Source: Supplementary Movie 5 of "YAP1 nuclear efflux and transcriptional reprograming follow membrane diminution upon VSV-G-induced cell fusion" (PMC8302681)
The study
The authors make cultured human cells express the viral fusogen VSV-G, wash them for 5-10 s with a low-pH Fusion Buffer so that adjacent plasma membranes can fuse, and study what fusion alone does to cell structure and gene expression, without tissue cues.

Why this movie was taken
It is part of the basic description of physical changes after fusion is triggered, here by nuclei tracking. The cells are probably SUM-159 (human breast cancer line), but the text available does not name the line for this movie. Left panel: greyscale fluorescence, apparently a cytoplasmic marker (not stated), with software overlays: numbered coloured dots that mark individual nuclei and build up into tracks, and a dot labelled R, probably a reference point. Right panel: nuclei in blue (dye or tag not stated), with the R dot repeated. The printed clock runs from 0 to 60 min over 61 frames, about 1 min per frame. Scale bar length is not stated.

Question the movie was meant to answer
Do nuclei change position after cells are induced to fuse, and if so how, and when?

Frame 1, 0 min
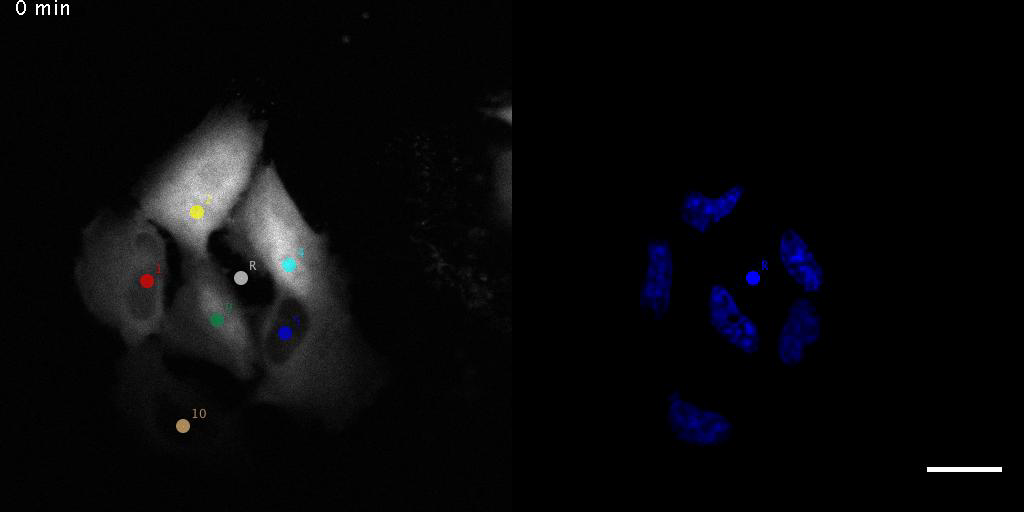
These are cultured human cells, each with its own nucleus and plasma membrane, that have been made to carry VSV-G. The virus normally uses this protein to fuse with an endosome: acid makes the G trimers come apart into extended monomers and dimers, which insert fusion loops into the facing membrane, fold back and pull the two bilayers together (PMC11616707). Here the low-pH wash should trigger the same refolding between touching cells, opening pores that can widen until several cells share one cytoplasm, a syncytium. Nuclei are usually held in place by microtubules, motors and actin linked to the nuclear envelope, so the experiment asks whether they stay put once the boundaries between cells are lost.

At clock zero the group still looks like separate cells. Six tracked nuclei are spread out, five of them around a cell-free gap containing R and nucleus 10 farther off in a very dim cell. The presumed cytoplasmic marker differs sharply between neighbours, so the cytoplasm has not fully mixed. Between nuclei 4 and 5, however, the signal grades from bright to dim without a clear border, and nucleus 5 is much darker than its cytoplasm. Marker may already be entering that cell faster than it reaches the nucleus, though overlapping cells or uneven expression could look the same.

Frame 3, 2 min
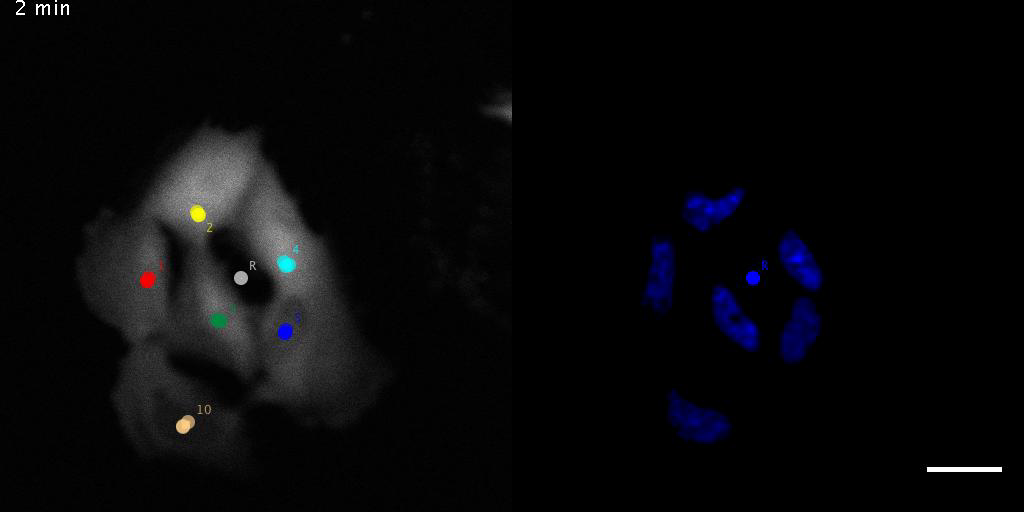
The cells are sharing cytoplasm, while their nuclei stay essentially where they were. The presumed cytoplasmic marker falls in the bright cells around nuclei 2 and 4 and rises about threefold in the very dim cell around nucleus 10, at a similar pace in both minutes. Cell 5 is a recipient too: its cytoplasm brightens and its dark nucleus roughly doubles in signal. Opposite changes in donors and recipients fit marker diffusing through fusion pores and are hard to explain by bleaching. A shift in focus could add to them, since cell edges also change in sharpness. Cell 2 remains brightest, so mixing is incomplete, probably limited by narrow pores or contacts.

Nucleus 5 becomes less dark relative to its cytoplasm, which supports the earlier idea that marker arrives there first and then crosses the nuclear pores more slowly. The end of cell 2 farthest from the gap also draws in, perhaps by actomyosin contraction.

The six nuclei keep their spacing and orientation, with only slight shifts in their tracks. Cytoplasmic exchange therefore precedes any large nuclear movement, and the anchoring cytoskeleton probably still holds them.

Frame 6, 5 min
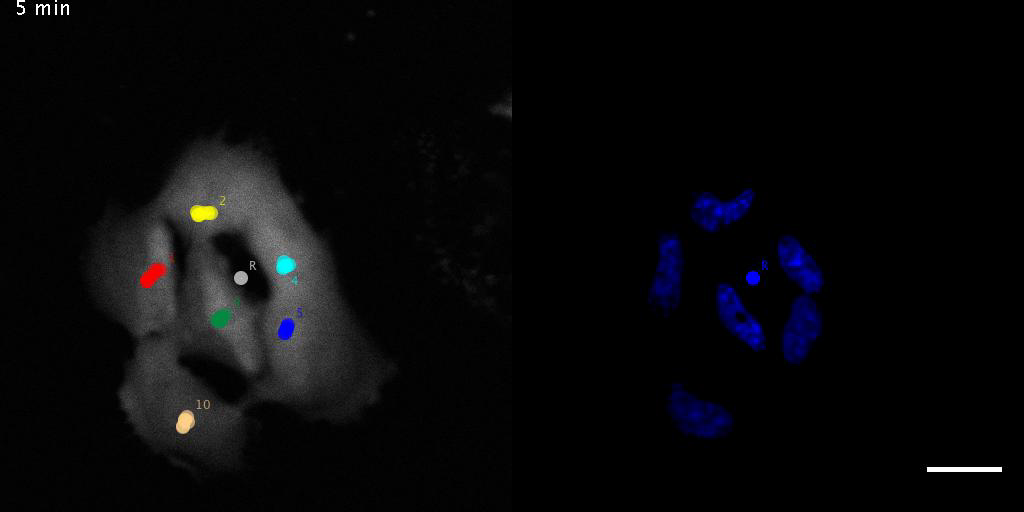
Cells 2, 4 and 5 now behave as one cytoplasm. The contrast between cells 2 and 4 fades mostly between 2 and 4 min and their dark border disappears, as expected if fusion pores have widened or multiplied enough for marker to diffuse freely. Nucleus 5 no longer stands out as a dark area, so marker has probably equilibrated across its nuclear pores. Cell 10 keeps brightening, but it and the outer part of cell 1 remain dimmer, either because their connections are more restrictive or because they are thinner there.

The nuclei have begun to shift. Nuclei 1 and 2 move steadily by a fraction of a nuclear length, and nuclei 5, 10 and the central one shift less; all end slightly nearer R, while nucleus 4 barely moves. Several share a direction, so this may be bulk displacement rather than true clustering. The margins around cells 1, 2 and 10 draw in, so actomyosin tension redistributing through the joined cells could be pulling the nuclei, with microtubule motors a possible alternative.

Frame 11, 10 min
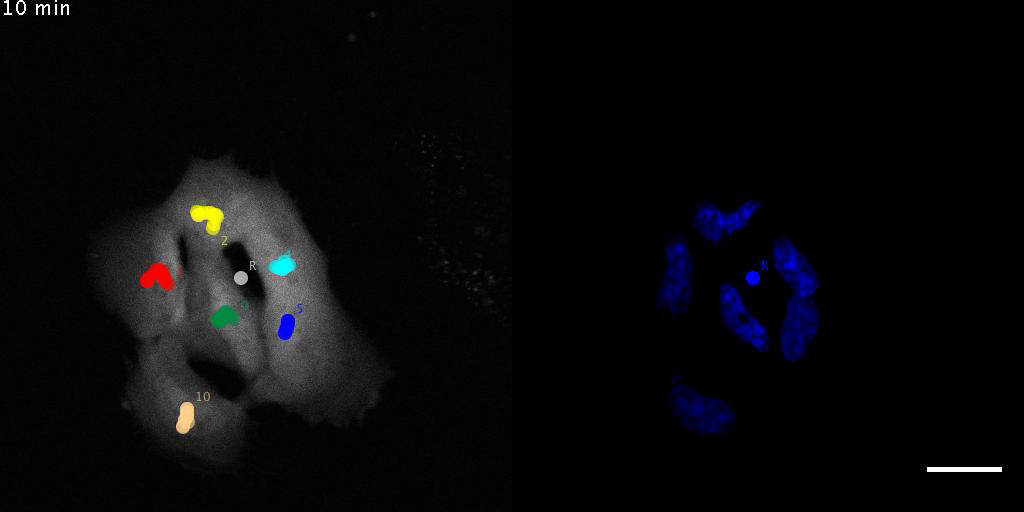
The syncytium is now tightening, and its nuclei begin to converge. Nuclei 1 and 2 stop drifting along the group and turn inward, nucleus 2 most sharply between 8 and 9 min. Nucleus 4 shifts the opposite way, toward R, by 10 min, while nucleus 10 creeps in from its side. Because these paths come from different sides, simple bulk displacement, raised earlier, now explains less, though each step is still only a fraction of a nuclear length.

The outer margin of cell 2 pulls in during the same minute that nucleus 2 turns, and it travels farther than the nucleus. The slit beside cell 1 and the gap at R also narrow. Contraction of a shared actomyosin cortex, with neighbouring cell bodies spreading into the gaps, could carry the nuclei inward; microtubule motors remain possible.

Cells 1 and 10 stay dimmer, and a dark seam persists between the central cell and cell 5, so some boundaries may still be intact.

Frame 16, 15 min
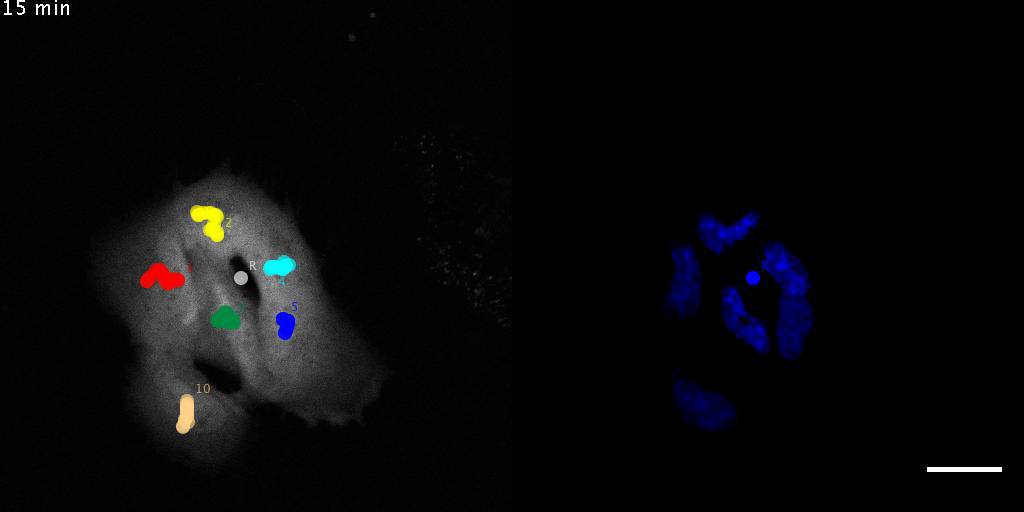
The nuclei keep closing in slowly, now almost all around the ring, as the syncytium fills its internal gaps. Nuclei 1 and 2 continue inward, 4 and 5 shift from the opposite side, and 10 creeps toward the group, all by small steps. The central nucleus barely moves, so the others are gathering around it rather than the whole group drifting.

Nucleus 1 advances about two to three times as far as the cell margin directly behind it. That weakens simple margin retraction as the cause for this nucleus and leaves room for internal transport, by microtubule motors or cortical flow. It does not exclude contraction, because the shoulder of cell 1 next to cell 2 draws in about as far as the nucleus moves, and the margin beside nucleus 4 retracts along with that nucleus. Near cell 2 the margin also draws in, leaving fine spikes that are probably retraction fibres.

The slit beside cell 1 largely fills and the border between cells 1 and 10 fades, suggesting continued spreading or wider openings, although softer focus could blur both. The seam between the central cell and cell 5 persists, so joining there may remain incomplete.

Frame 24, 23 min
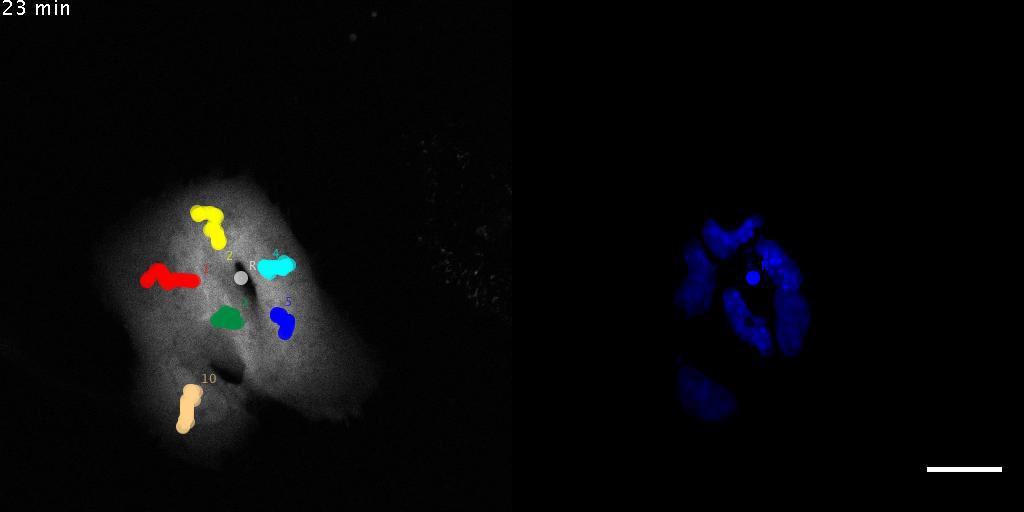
The syncytium is rounding up into a more compact body as its nuclei keep converging. Nucleus 1 travels farthest, advancing steadily almost straight toward R; nucleus 10 comes next, while 2, 4 and 5 take smaller inward steps and the central nucleus hardly moves. Nuclei 1, 2, 4 and 5 now form a tighter ring with the central nucleus; 10 still lags outside.

The margin behind nucleus 1 creeps in only about a third as far as the nucleus and comes to rest at about 20 min, yet the nucleus still takes a short step afterwards. Edge retraction therefore cannot account for all of its movement, which leaves a part for internal pulling by microtubule motors or cortical flow, though the movie cannot separate these.

The margins beside cells 2 and 4 retract farther and lose their spikes, the gap near cell 10 shrinks, and marker brightens between nuclei 1 and 2 as the periphery dims. The cell body is probably thickening centrally under actomyosin tension, although a focus change could contribute. The seam between the central cell and cell 5 is fainter but still visible.

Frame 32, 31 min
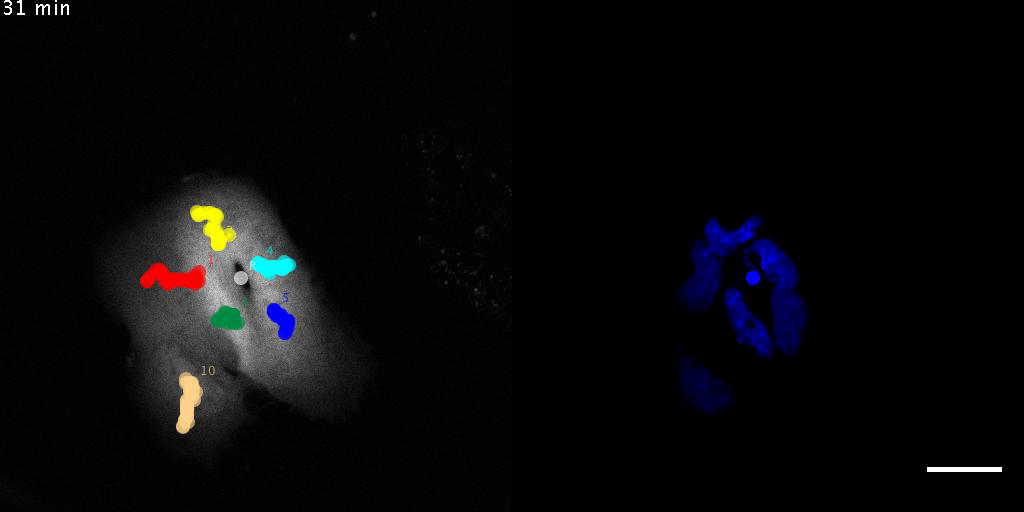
The inner ring is nearly packed, while nucleus 10 keeps coming in at its earlier pace, so the syncytium has not stopped drawing its nuclei inward. Nucleus 10 now moves at least as far as any other. Nucleus 1, which travelled farthest before, gains only a short step, with the margin behind it at rest; nuclei 4 and 5 edge toward R, and nucleus 2 shifts sideways early, then mostly stays put.

Nuclei 1 and 2 now meet or overlap in projection, and 4 and 5 already lie end to end, forming a nearly closed ring around the slit at R. Because nucleus 10, which has room ahead, does not slow, crowding explains the slowing of the ring better than a general loss of pulling force.

Cytoplasm spreads over most of the gap near cell 10 by about 26-27 min, and the slit at R shortens. Marker brightens between nucleus 1, the central nucleus and R while cell 10 and the outer part of cell 5 dim. The DNA label of nucleus 10 fades together with the marker around it, which simple movement of marker would not cause; central doming that leaves the periphery thin, or a change of focal plane, fits better. The first faint folds appear beyond the margin of cell 2 and beside cell 10 by 31 min. The central seam fades further, but complete joining there remains uncertain.

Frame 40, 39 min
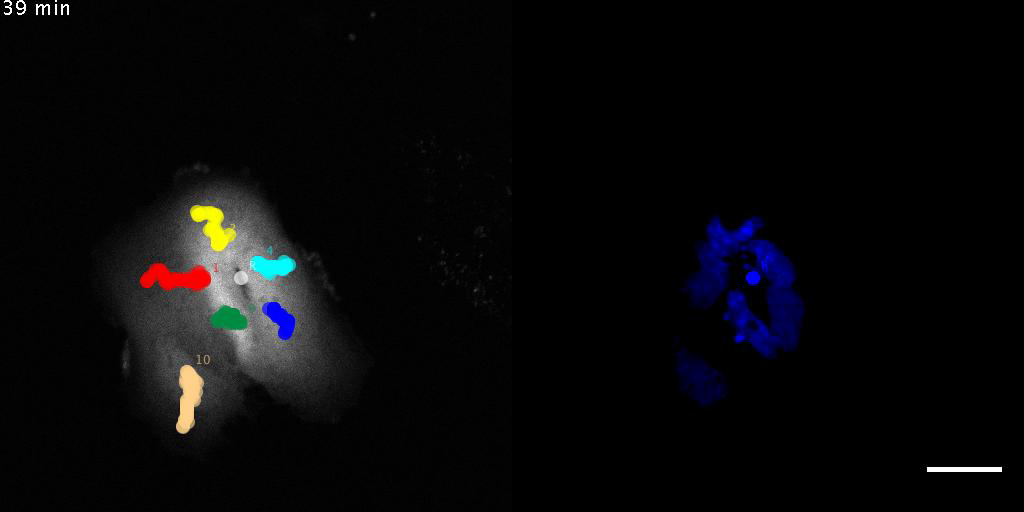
The nuclear cluster is close to its settled arrangement, while the edge of the syncytium becomes active again. Nucleus 1 gains one short step and nucleus 5 shifts slightly inward, mostly at the end; the outer ends of nucleus 5 and the central nucleus come close enough to touch in projection. Nuclei 2, 4 and most of the central one hold position, as expected if crowding balances any remaining pull. Nucleus 10, still outside the ring with room ahead, advances farthest in this interval, so inward pulling has probably not stopped.

The slit at R becomes fainter and narrower as cytoplasm closes in from its sides, yet the ring nuclei barely advance, so closing this space does not by itself bring them together.

The thin folds beyond cell 2 and beside cell 10, near its join with cell 1, grow clear at 32-33 min, when others appear outside cell 4 and then lengthen. They lie outside the former smooth edge, so they are probably actin-driven ruffles, suggesting that the periphery is shifting from retraction to protrusion. Blebs are possible, and actin is not labelled here.

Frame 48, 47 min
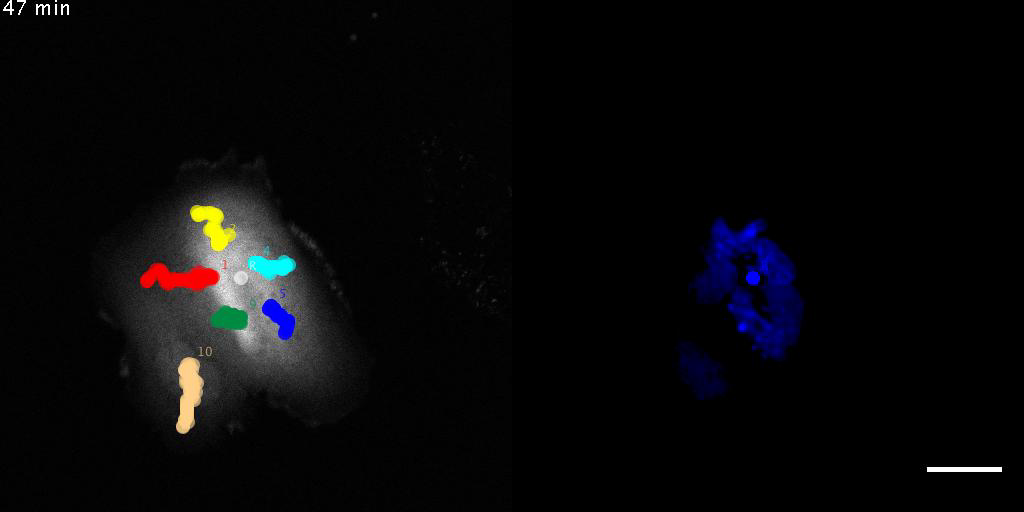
The syncytium closes most of the slit at R while its edge switches more fully to protrusion. The slit fades gradually and is hard to make out by 47 min, with marker across most of it, so cytoplasm has probably spread or thickened over the space; softer focus could exaggerate this. The nuclei still surround a narrow nucleus-free centre, so they are not simply swept in as cytoplasm fills it.

Nucleus 1 gains a short step and nucleus 10 keeps creeping toward the ring, while 2, 4 and 5 almost hold position. The central nucleus slides slightly toward nucleus 5, and the cleft between their outer ends closes until they overlap in projection. The nuclei with most room thus still advance, which supports a weak inward pull persisting against crowding.

The folds beyond cell 2 move farther out, and those beside cell 4 lengthen into a nearly continuous band within a few minutes. This sheet-like growth favours actin-driven ruffling or lamellipodia over blebs. Spreading probably no longer competes with strong contraction, yet the cluster stays together, so its compactness does not require continued edge retraction.

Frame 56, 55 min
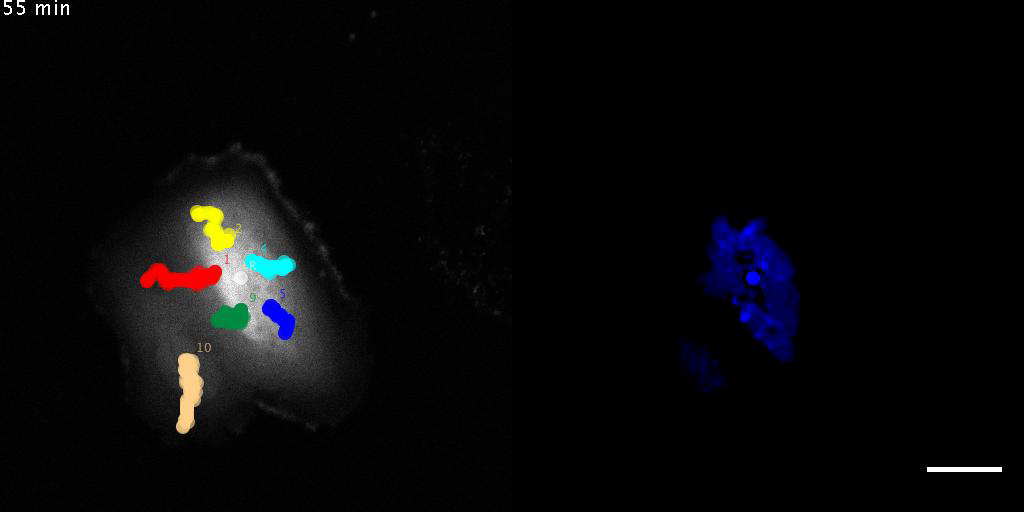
The syncytium is spreading a thin, active edge while its packed nuclei make small late moves into the remaining central space. The ruffles beyond cell 2 and beside cell 4 join into one nearly continuous rim by about 50-51 min, which then advances slightly, and another band develops along cell 5's edge facing cell 10. A dim zone separates the rim from the cell body. It is probably a thin lamella holding little marker, with actin polymerizing at a coordinated edge, consistent with a shared cortex but not proof of one.

Marker now brightens across the former slit at R, suggesting thicker cytoplasm there. The tracks of the central nucleus (9) and nucleus 1 step toward R at about 52-55 min, and nuclear signal encroaches on the empty centre. The central nucleus also slides farther over nucleus 5, carrying a dark, probably nucleolar, spot with it, while 2, 4 and 5 nearly hold. Nucleus 10 still creeps in, though its label is fading and its position is less certain. Nucleus 1 moves no faster than before the slit closed, so closure gives no sign of having freed it. The edge spreads as nuclei tighten, so whole-cell shrinkage cannot explain these last steps; microtubule motors or local cortical flow remain candidates.

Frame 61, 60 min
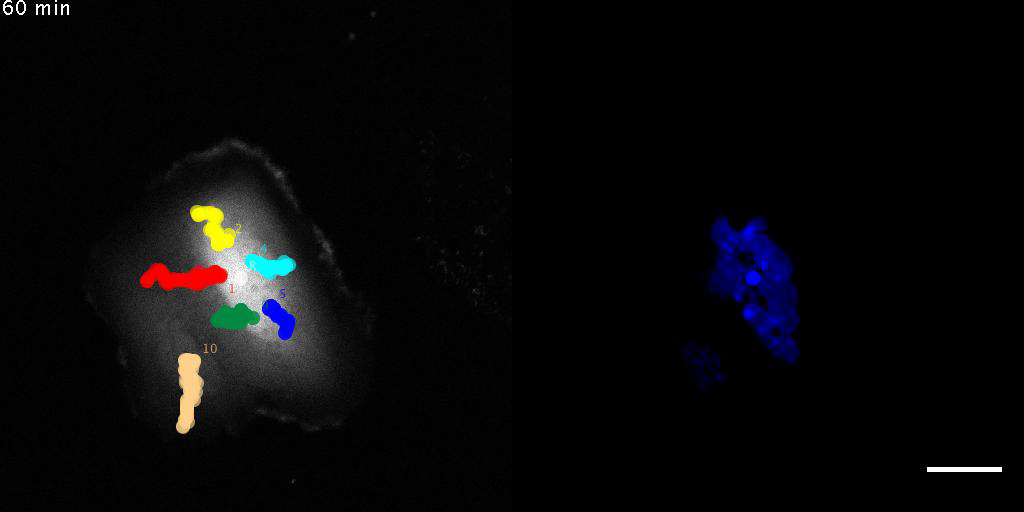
The syncytium ends the hour with its nuclei nearly settled while its edge keeps remodelling. Nuclei 2, 4 and 5 hold position and nucleus 1 edges inward a little, its trailing end drawing into the cluster, so pulling and crowding are probably close to balanced. Nucleus 10 stays outside and its track stops, but its label is now so faint that a small further advance cannot be excluded. Its marker-filled surroundings are faint too, so it probably lies largely outside the optical section.

The central nucleus's track shifts at 59-60 min, sideways toward nucleus 5. The dark spot inside it has moved the same way by a similar amount since 55 min, so this is probably real sliding over nucleus 5 rather than a tracking error, although overlap makes the outlines hard to separate.

The rim beyond cell 2 smooths into a continuous arc and advances slightly, while beside cell 4 it becomes patchier, as expected if actin-driven protrusion varies locally.

Overall, nuclei converge after cytoplasmic mixing begins, with the ring forming mostly within the first half hour, then pack together without visibly fusing into one. Which forces move them remains untested here.

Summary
VSV-G, refolded by low pH, should join neighbouring plasma membranes so that cells share cytoplasm and mechanical load. At 0 min six nuclei lie in cells with sharply different marker levels. By 2 min bright cells dim while dim cell 10 and cell 5 brighten, and by 5 min most borders between cells 2, 4 and 5 have faded, consistent with fusion and mixing. The nuclei barely move at first, begin shifting by 5 min, and turn inward from several sides by about 10 min. The inner five advance in small steps until about 23-31 min, when crowding probably slows them, while nucleus 10 keeps a nearly even pace. Meanwhile the outer margins retract and internal gaps fill, giving a more compact body. From about 31-33 min thin ruffles, probably actin-driven, appear and form a partial rim, while the slit at R closes by about 47 min. By 60 min five nuclei are packed together, with no clear sign of nuclear fusion, and nucleus 10 remains outside. The forces responsible were not tested.

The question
Yes, in this group the nuclei change position: they converge toward R. Comparing 0, 10, 23 and 60 min shows this best. Cytoplasmic mixing comes first and clear inward movement follows by about 10 min. The mean distance of the inner five from R halves over the hour, about two-thirds of that change by 23 min. Nucleus 1 travels farthest, roughly its own length; nucleus 10 comes nearly as far but more evenly, and its fading label hides its last few minutes. Tracks from opposite sides argue against simple drift.

The movie answers whether and when clearly for this group, but how only partly. It shows one group without an unfused, acid-washed control, and late overlap makes individual positions uncertain. In Supplementary Movie 1 one neighbour that never takes up marker offers a weak comparison: its nucleus, cut by the image border, shifts about 5 µm, while five trackable nuclei in the joined cells shift about 8-21 µm.

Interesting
First, nucleus 1 keeps advancing after about 20 min, by almost half its length, although the margin behind it has come to rest; the margin retracts mostly before 8 min. Microtubule motors or cortical flow may pull the nucleus internally, with early retraction adding to the start. I am fairly sure of the timing, but not the mechanism. Nocodazole, dynein inhibition, blebbistatin and LINC-complex disruption, applied without blocking fusion, could separate these.

Second, the margin changes from retraction to ruffling at about 31-33 min, and similar folds appear outside the smooth edge from about 24-28 min in Supplementary Movie 1. This could reflect falling contractility and rising Rac activity in the joined cell, or simply recovery from the acid wash. I am fairly sure of the switch, but unsure of its cause. Acid-washed cells lacking VSV-G, an actin reporter, a Rac sensor and Arp2/3 inhibition would help.

Third, nucleus 5 starts much darker than its cytoplasm, then evens out by about 5 min. Marker probably crosses its nuclear pores more slowly than it spreads through cytoplasm, so mixing may reach nuclei minutes later. Receiver nuclei in Supplementary Movie 1 also stay dark for minutes after their cytoplasm fills, so my confidence is fairly good, though focus may contribute. Photoactivating tracers of different sizes in one cell would test this.

